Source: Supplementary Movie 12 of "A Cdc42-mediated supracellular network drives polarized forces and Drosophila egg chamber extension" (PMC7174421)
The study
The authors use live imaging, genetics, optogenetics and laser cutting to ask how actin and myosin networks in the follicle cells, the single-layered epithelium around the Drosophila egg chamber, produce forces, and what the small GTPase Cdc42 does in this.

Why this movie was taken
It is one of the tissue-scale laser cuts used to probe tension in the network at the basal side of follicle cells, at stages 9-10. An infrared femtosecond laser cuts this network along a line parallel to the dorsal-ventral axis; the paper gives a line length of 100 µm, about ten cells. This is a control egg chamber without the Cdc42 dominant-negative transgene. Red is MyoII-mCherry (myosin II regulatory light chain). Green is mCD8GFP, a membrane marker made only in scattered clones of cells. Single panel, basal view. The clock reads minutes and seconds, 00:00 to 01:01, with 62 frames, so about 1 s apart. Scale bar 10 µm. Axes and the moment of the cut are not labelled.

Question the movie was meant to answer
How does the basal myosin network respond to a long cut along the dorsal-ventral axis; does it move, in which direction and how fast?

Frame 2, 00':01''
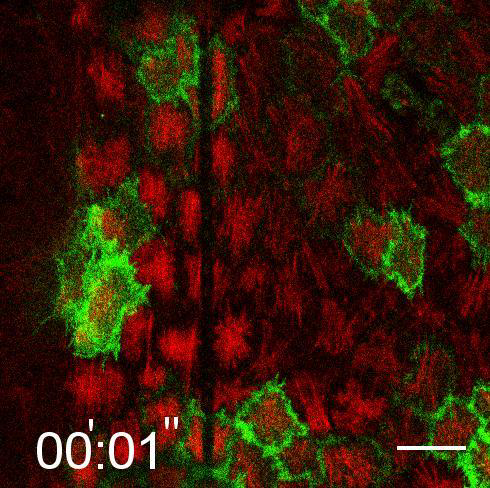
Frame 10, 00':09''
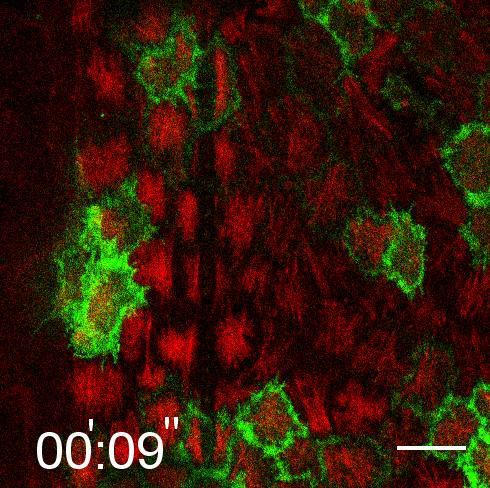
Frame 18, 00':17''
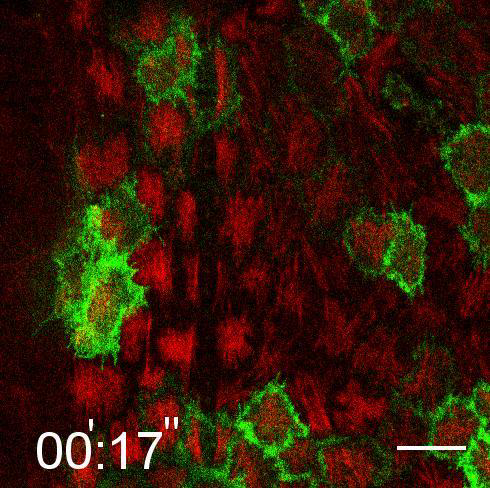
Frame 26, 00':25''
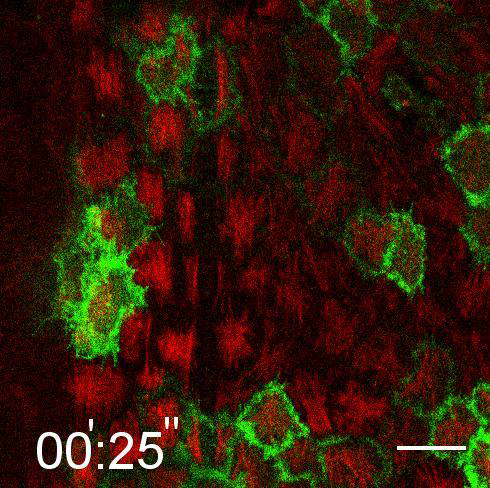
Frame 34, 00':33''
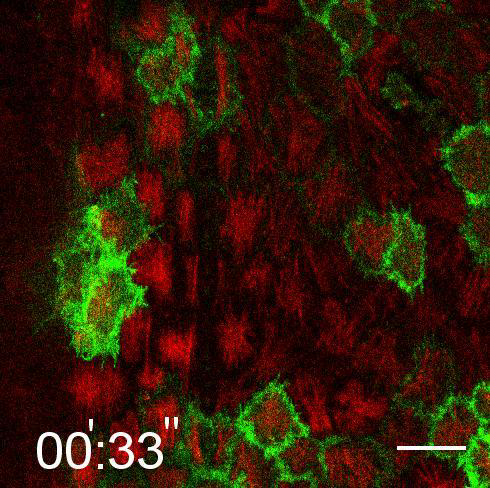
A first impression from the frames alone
Much of the late gap widening is loss of myosin at the edges, and this loss may feed the slow creep. By the notes' measurements, the gap widens from about 1.9 to 3.5 µm after the cut (about 1.6 µm), while nearby arrays separate by only about 0.7 µm more (0.4 to 1.1 µm). Over half of the late widening is therefore narrowing and fading of the trimmed strips, not tissue recoil. Creep also continues without a plateau while these strips lose myosin. Inference: the creep may be partly active, with severed fibres at the margin disassembling and handing load outward, instead of being only passive viscous yielding. In either case, gap width overstates recoil in cuts made along the fibres.

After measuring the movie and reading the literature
Trimmed myosin strips fade beside a laser cut
After one long laser cut in a fly egg chamber, all ten trimmed myosin strips that were measured lost signal within a minute beyond photobleaching, while tissue a few micrometres away also kept moving apart, so the later widening of the gap mixes tissue movement and myosin loss.

A long laser cut parallel to the basal stress fibres leaves narrow myosin strips on either side of a dark slit. The first reader proposed that over half of the later widening is loss of myosin from these strips, and that this may feed the slow creep. The tests that would settle cause (F-actin marker, z-stack, Rok inhibition, a second cut of this kind) cannot be run with these movies.

The loss is real in this egg chamber. In 10 of 10 trimmed strips, 0.31-0.64 of the myosin remains after bleaching correction, below all 19 distal arrays (0.85-1.11). The excess lies mainly within 4-6 µm of the cut. Membrane signal in one cut cell is steady on the left but falls to 0.77 on the right, so tilt or defocus is not cleared on that side.

Its share of the widening is unsettled. Landmarks about 7.5 µm away, clear of the strips, account for 51% of the 1.25 µm widening (45-57%; more than half in 4 of 6 bands). Landmarks at 3.5 µm give 72%, but include the fading strips. Extrapolation to the edge gives about 79%, and two green membranes moved 0.43 and 0.53 µm away from the cut. Against this, in 7 of 10 strips narrowing exceeds half of the near-edge motion (mean 0.66 µm near, 0.30 far). A fair range for the non-recoil part is 20-60%. Fixed red thresholds overstate widening.

Creep continues without a plateau. Rows that lose more myosin do not clearly separate more (rho -0.28, p=0.32); position along the cut matters more (rho -0.75). That favours passive, crack-like opening, by inference, but a modest active part cannot be excluded.

Repetition is weak. Beside the single-cell cut of Movie 9, the one cell cut fades like its neighbours. In Movie 13, 0 of 5 tracked margin strips (0.51-0.86) fall below the second row (0.37-0.55), yet 2 of 3 thin, dim remnants do. Remaining width, local damage, tilt and tension-dependent disassembly all stay open.

The paper measures speed by PIV at 2 s and, in what I read, reports neither late widening nor myosin loss, so its numbers are unaffected. Loss of fibres without tension is known in cultured cells (PMC4714978). This is a modest single-movie case and a caution about gap width.

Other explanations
1. Active creep: myosin loss drives the opening (about 0.12). For: both run through the same minute and decelerate. The direction of the row-wise correlation fits (rho -0.28, p=0.32), as does near-edge motion against retained myosin (rho -0.52, p=0.13, confounded by erosion). Movie 9 has neither excess loss nor long creep (about 0.2 µm, mostly in 15 s). Against: neither correlation is significant, far edges show none (rho -0.18, p=0.63), and position along the cut explains separation better. With so few rows a modest effect cannot be excluded.

2. Strip erosion is over half of the widening (first reader's claim; about 0.3). For: 7 of 10 strips. Against: 4 of 6 bands with clean landmarks, and green membranes.

3. Bleaching plus threshold explain everything (about 0.05). Rejected by 10 of 10 strips lying below all 19 distal arrays.

4. Defocus or tilt as main cause of fading (about 0.15; as a contributor 0.3). In the bottom cut cell green is 1.02 on the left and 0.77 on the right, where red keeps 0.64 and 0.57. Fine/coarse sharpness at the cut fell from 0.052 to 0.048 and 0.077 to 0.074 while the left far field rose. The right side is therefore not cleared.

5. Delayed photodamage (about 0.25 as cause). Confined near cut cells; Movie 9 shows no excess (0.70-0.73 beside the cut, about 0.73-0.76 in neighbours).

6. Remaining width decides: thin strips fade, thick ones last. Movie 12 strips are 0.8-2.7 µm wide; thick Movie 13 margins last and some thin remnants fade. Untested.

7. Myosin pulses: unlikely for ten strips together, but one intact neighbour fell to 0.68.

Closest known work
Nearest, PMC4714978 (opened, passages): in cultured U2OS cells laser ablation lowers stress-fibre tension, MLCK inhibition disassembles contractile fibres, and the authors propose that fibres not under tension are lost through ADF/cofilin. Same: fibre loss after loss of tension. Different: that is actin, in culture, with cuts breaking the fibre. What is left as new here: the MyoII loss seen in 10 strips of one egg chamber after a cut along the fibres; its cause is untested.

PMC7263567 (opened, passages): basal cuts of follicle-cell boundaries followed to 15 s; returned passages describe no margin myosin loss.

PMC5865161 (opened, passages): basal myosin oscillation attributed to a ROCK and phosphatase oscillator rather than cortical tension; speaks mildly against a simple tension explanation.

PMC4559901 (abstract opening only): viscoelastic retraction of cut stress fibres.

Nine searches of titles and abstracts found no paper with this result; full texts were not searched.

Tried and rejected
Fixed red thresholds: rejected, because they merge with dim intercellular bands and give up to 4.5 µm spurious widening. Near-edge motion against retained myosin: circular. Red landmarks at 3.5 µm as a clean recoil measure: downgraded, since the boxes contain the fading strips. Static distal boxes in Movie 13: tissue leaves them. Tracking failed for Movie 13 band b and its second row, and for the end of lower band c, which jumps to another row. Movie 13 opens abruptly again near frame 38, so its creep was not used. First strip script crashed and was rewritten. On re-checking I withdrew two earlier statements: that most widening is certainly recoil, and that the loss simply does not repeat. All 40 calls are used.

